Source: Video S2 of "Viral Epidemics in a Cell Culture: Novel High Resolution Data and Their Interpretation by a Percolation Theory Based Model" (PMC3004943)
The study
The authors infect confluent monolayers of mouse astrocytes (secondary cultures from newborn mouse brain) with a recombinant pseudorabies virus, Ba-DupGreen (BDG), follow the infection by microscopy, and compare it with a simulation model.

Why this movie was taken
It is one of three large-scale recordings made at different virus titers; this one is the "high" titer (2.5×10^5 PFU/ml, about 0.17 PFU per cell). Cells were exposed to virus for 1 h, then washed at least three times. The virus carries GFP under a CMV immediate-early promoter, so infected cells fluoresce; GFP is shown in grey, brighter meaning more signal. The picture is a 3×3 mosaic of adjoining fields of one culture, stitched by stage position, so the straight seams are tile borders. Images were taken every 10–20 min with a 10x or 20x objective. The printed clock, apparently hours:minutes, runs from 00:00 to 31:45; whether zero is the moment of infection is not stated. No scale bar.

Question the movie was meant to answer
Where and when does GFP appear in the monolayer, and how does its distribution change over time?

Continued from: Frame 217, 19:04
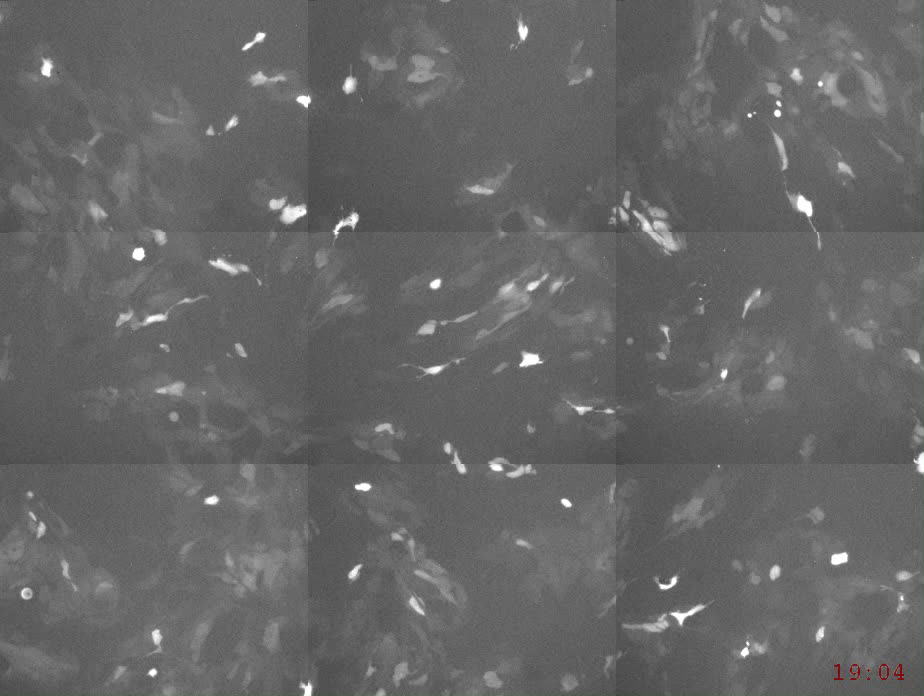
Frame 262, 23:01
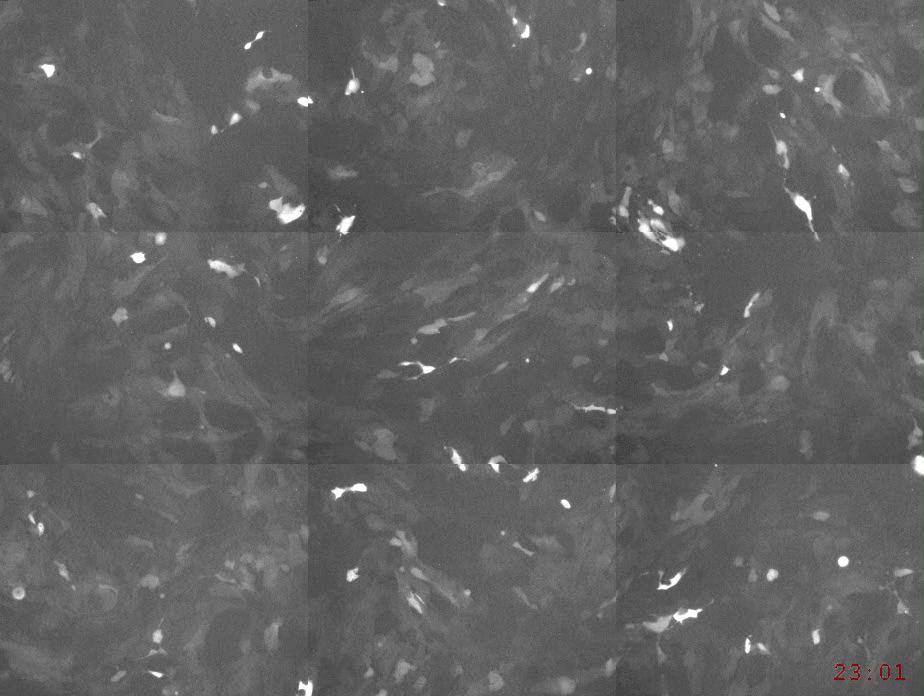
Second-round infection now reaches most of the sheet: pale GFP-positive astrocytes fill in between the earlier patches, which largely merge in the left, lower and upper central fields. The gradual rise over hours fits new expression in neighbours that received progeny. The branched spindle cell in the central field, previously without a halo, now has a few faint neighbours, so spread there was probably late rather than absent.

Older infected cells are lost in different ways. The angular cell beneath the elongated group is still large at 20:51, then collapses abruptly by 21:12, rounds up with thin residual strands by 21:55 and is a speck at 23:01, suggesting terminal collapse. One group member rounds at 20:51, splits into two round bodies by 21:12 and is gone by 21:34, as in fragmentation followed by detachment or rupture. Between 20:51 and 21:12 a compact cell to its left gives way to a broad pale patch. Its total GFP hardly changes, so the protein has spread rather than leaked, again fitting fusion or relaxation. Most round fragments of the collapsed upper right astrocyte disappear.

Several dark ovals persist while surrounding cells turn positive, which favours non-expressing cells or gaps over simple lack of exposure to virus.

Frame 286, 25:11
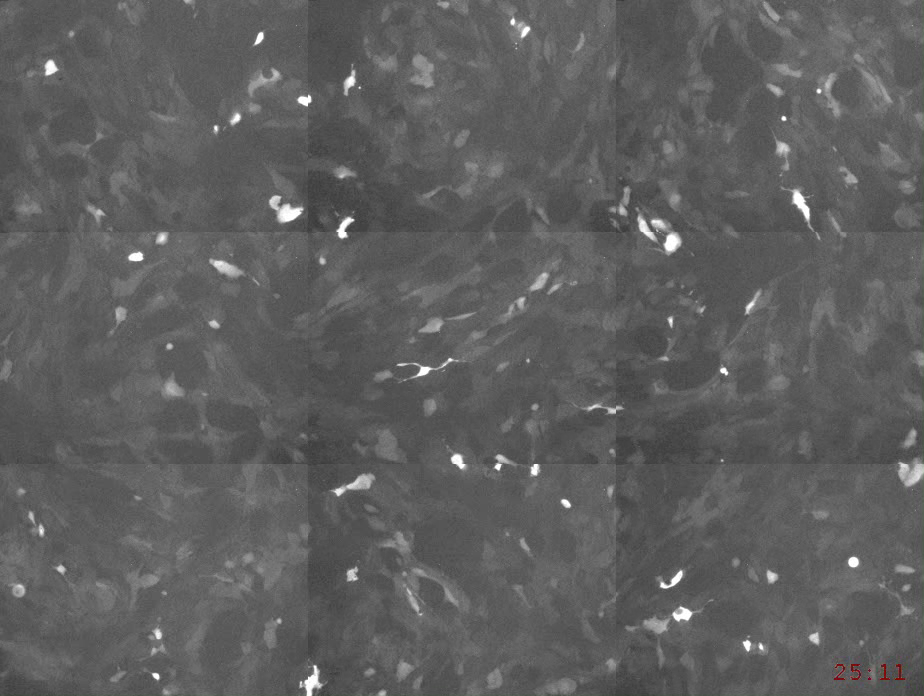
The second-round hosts are filling in the remaining dark stretches, so pale GFP-positive astrocytes now form an almost continuous sheet and separate patches are harder to recognise. This rise is gradual, consistent with many cells expressing viral genomes together, though background shifts prevent a reliable rate. Dark ovals stand out more sharply, including one in the lower central field, because GFP rises around them. They remain either non-expressing cells or gaps.

Older infected cells change faster. A compact dumbbell-shaped cell at the top of the lower central field gives way to a broader, paler body between 23:22 and 23:44, and an intense cell at the right edge does the same between 24:06 and 24:27. Fusion with a dimmer neighbour or sudden relaxation could explain both.

Elsewhere, one end of the fragmented upper right cluster consolidates into a round body by 24:06. A spherical cell in the lower right field slowly drifts, suggesting weakened adhesion, and a small intense cell in the middle left field is lost.

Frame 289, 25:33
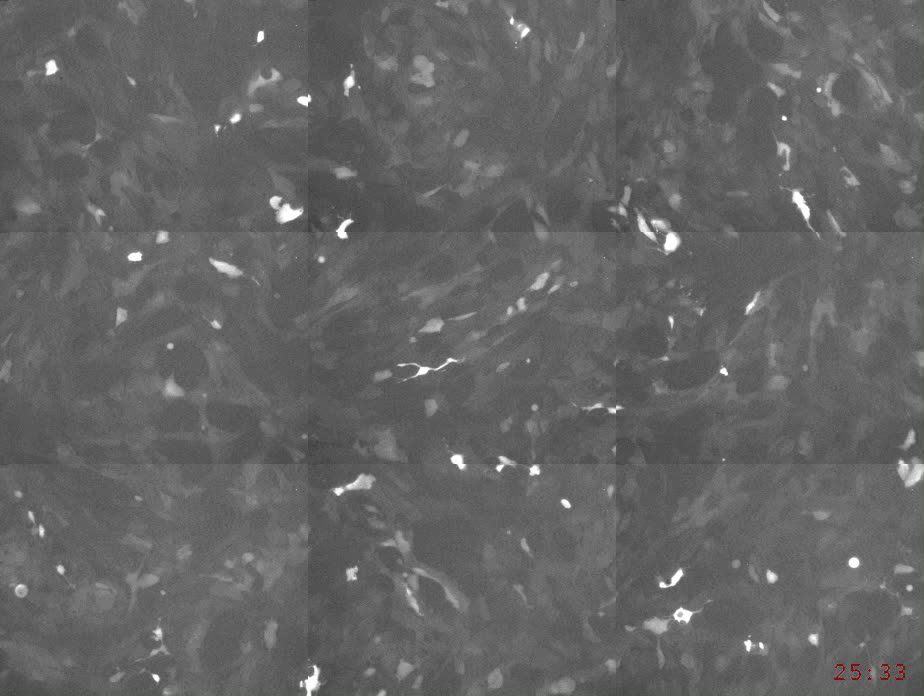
The second-round infection gains no clear new territory in these 22 minutes; pale GFP-positive astrocytes still fill most of the sheet, and the shifting background prevents reading a small rise in expression. Dark ovals persist, and one in the middle left field has a clearer edge, without showing whether it holds an uninfected cell.

Strongly infected cells keep remodelling. In the lower right field, a compact, process-bearing cell now shows a more complete GFP rim around a dark centre, which could be a vacuole or a nucleus with less GFP. The curved cell above it becomes more angular. An intense cell in the upper right field changes from a filled body to a hook, probably through contraction or local cytosol redistribution.

At the right edge, a small positive becomes rounder and brighter while the branched cell below loses visible arms. Retraction with concentration of existing GFP is likely, though membrane leakage could also make thin processes fade. The nearby spherical cell remains, so weakened adhesion has not yet led to visible loss.

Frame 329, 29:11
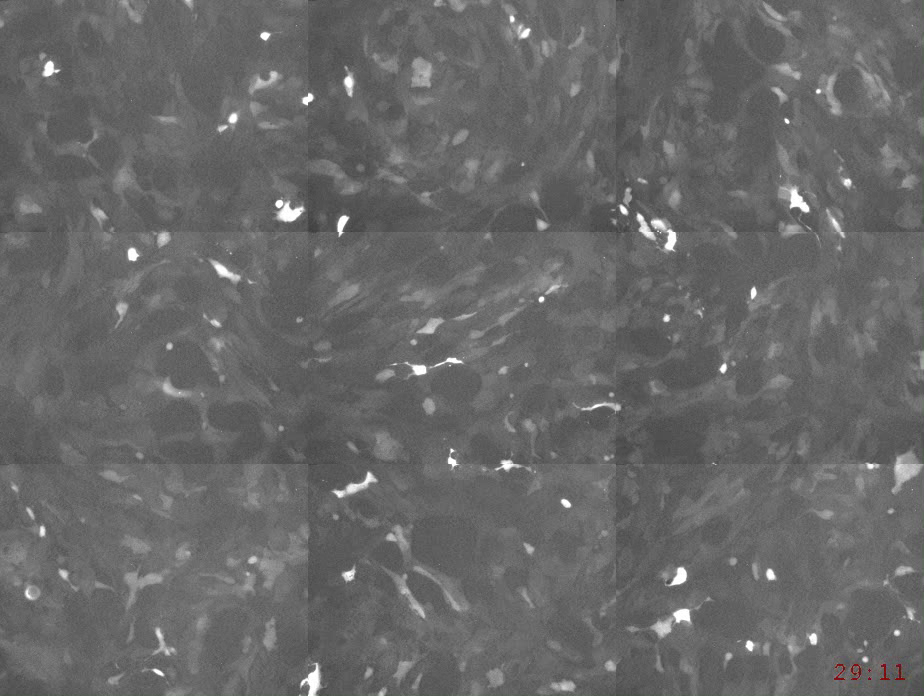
Infected astrocytes continue to be lost while expression around them still rises. Pale GFP-positive cells stand clearly above the darkest patches over about half the area, slightly more than at 25:33, so recruitment has slowed rather than stopped. Dark ovals look sharper, notably beside the branched cell of the central field and next to the forked cell in the lower central field. The centres of these two never rise clearly above background, and the first sharpens mainly because cells around it brighten. Non-expressing cells or gaps therefore remain possible, and neither oval need have lost GFP.

A real gap opens in the lower left field. A round, pale second-round patch beside an old spindle contracts into a brighter, blurred, two-lobed body from about 25:55, probably lifting off the substrate. It is gone between 28:27 and 28:49, leaving a dark space where GFP had been, which fits detachment better than gradual dying in place.

Older cells also fail. The drifting spherical cell in the lower right field is gone between 28:05 and 28:27, consistent with weakened adhesion. One compact cell at the top of the lower central field disappears between 27:21 and 27:43, and its leftmost companion shrinks and fragments after 28:27. The middle right spindle contracts to a small oval, whereas the right-edge cell broadens and pales, fitting fusion or relaxation.

The dark centre in the lower right cell fills by 26:38, so a stable vacuole is less likely.

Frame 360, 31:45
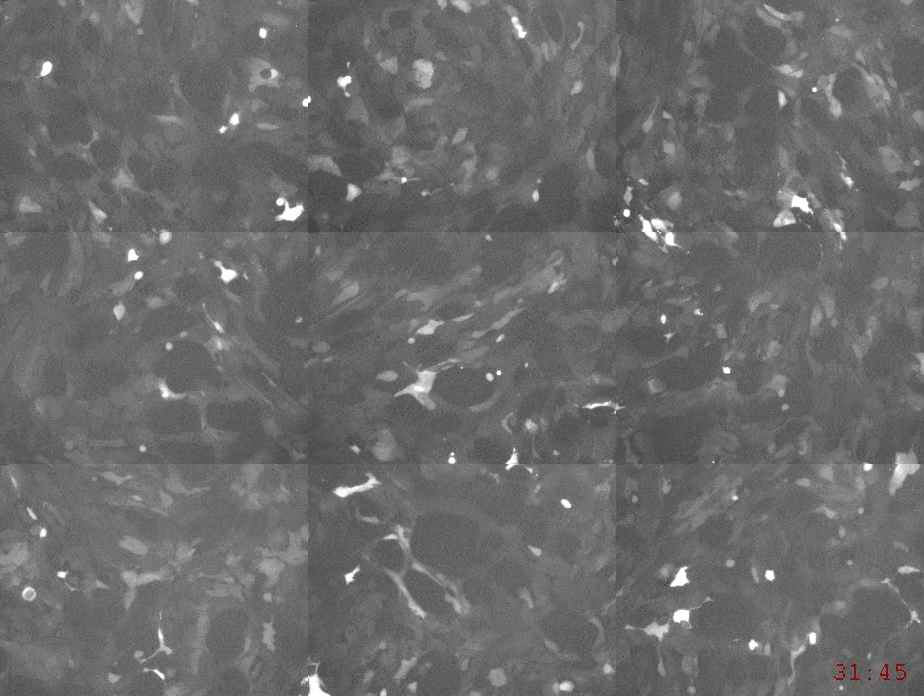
Infected astrocytes now appear to be merging as well as dying, while the pale GFP sheet still gains a little signal and the main dark ovals show no clear growth. Between 30:17 and 30:39 the branched cell of the central field changes from a compact, intense body into a broad, paler star. By 31:01 the small oval cell below is continuous with it, and a thin GFP-positive band follows the rim of the adjoining dark oval. The local GFP total stays about the same, as far as saturation allows, so protein was redistributed rather than lost. Simple spreading does not easily explain the altered neighbour, so this is among the better evidence for fusion, although membranes cannot be seen. Between 29:55 and 30:17 a compact upper central cell gives way to a paler, triangular one. The middle right oval does something different: it becomes a broad pale patch between 29:11 and 29:33 and the local GFP total falls by about a quarter, so leakage or partial loss is likely there.

Other old infections end in loss: a small round cell at the end of the elongated group is gone by 29:33, and a compact cell at the top of the lower central field has resolved into two spheres by then, resembling apoptotic fragmentation.

Thin strands border dark areas in the lower fields; retraction around gaps or unlabelled cells could explain them. Overall, GFP went from scattered to clustered to nearly sheet-wide, while infected cells were lost one by one. General breakdown of the monolayer is not shown.

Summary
Pseudorabies virus turns each astrocyte it infects into a GFP producer, a virus source and eventually, in many cases, a damaged cell. The viral genome is expressed from a CMV immediate-early promoter, so GFP marks expression rather than virus particles. The sheet stayed almost silent until about 02:04–02:25, then nearly sixty scattered astrocytes lit up across all fields by 05:34, no closer together than chance, as expected from random first-round delivery. Around 06:00 nearly all of them gained about a fifth more GFP per 20 minutes. They brightened further through 10:10, and some contracted, concentrating it. Between 12:17 and 15:08 broad, pale positive areas grew beside many of them, probably neighbours infected by first progeny. These patches multiplied by 18:42, largely merged by 23:01 and reached most of the sheet by 25:11, rising slowly afterwards. Meanwhile older infected cells rounded, fragmented, disappeared or abruptly became broader and dimmer, consistent with cell death, detachment and possibly fusion. Dark ovals sharpened as cells around them brightened. A second-round cell lifted off and left a gap by 28:49, but general breakdown of the monolayer is not shown at 31:45.

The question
GFP appears first in scattered single astrocytes, then in clusters around them, and finally across most of the sheet. The frames at 00:00 and 06:17 show the silent and scattered stages, 15:08 the first clusters, 23:01 their merging, and 31:45 the widest distribution, with dark ovals. Two companion recordings support this reading. At five times the titer about five times as many cells were positive near 06:00, and at one tenth of the titer isolated positives gained pale neighbours from about 07:45–08:27. Some newcomers here before 10:10 could therefore already be second-round. The movie answers where and when GFP becomes detectable clearly, but the underlying infection only partly. Late first-round expression, fusion and medium-borne virus cannot be excluded cell by cell. GFP-negative cells are invisible, so the infected fraction is unknown, and clock zero may not be the moment of infection.

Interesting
First, compact bright cells repeatedly became broad and dim within one or two time points. In the clearest case, between 11:35 and 11:56, area doubled while total GFP stayed within 5%, so protein was redistributed, not lost. The branched central cell, changing between 30:17 and 31:01, also took in a neighbour. Fusion is a good guess, with moderate confidence; relaxation would conserve GFP too. In cultured neurons this virus opens glycoprotein B-dependent fusion pores (PMC2763221). A membrane label, mixed differently labelled astrocytes, or a virus lacking glycoprotein B complemented for entry would test it.

Second, dark ovals persisted and sharpened. Two followed in detail, beside the central branched cell and in the lower central field, never became clearly positive inside while cells around them were or turned positive. Non-expressing cells and gaps both fit; only the lower left gap clearly replaced GFP-positive material. Confidence is low without phase contrast, nuclear and viral-antigen staining.

Third, second-round cells mostly stayed paler than early ones, even hours after appearing. Contraction of early cells, a later start or fewer genomes could explain this; interferon from infected cells restraining expression is more speculative. Confidence in the difference is moderate, in any cause low. Integrated GFP and genome counts per cell, with and without interferon-receptor blockade, would separate these.

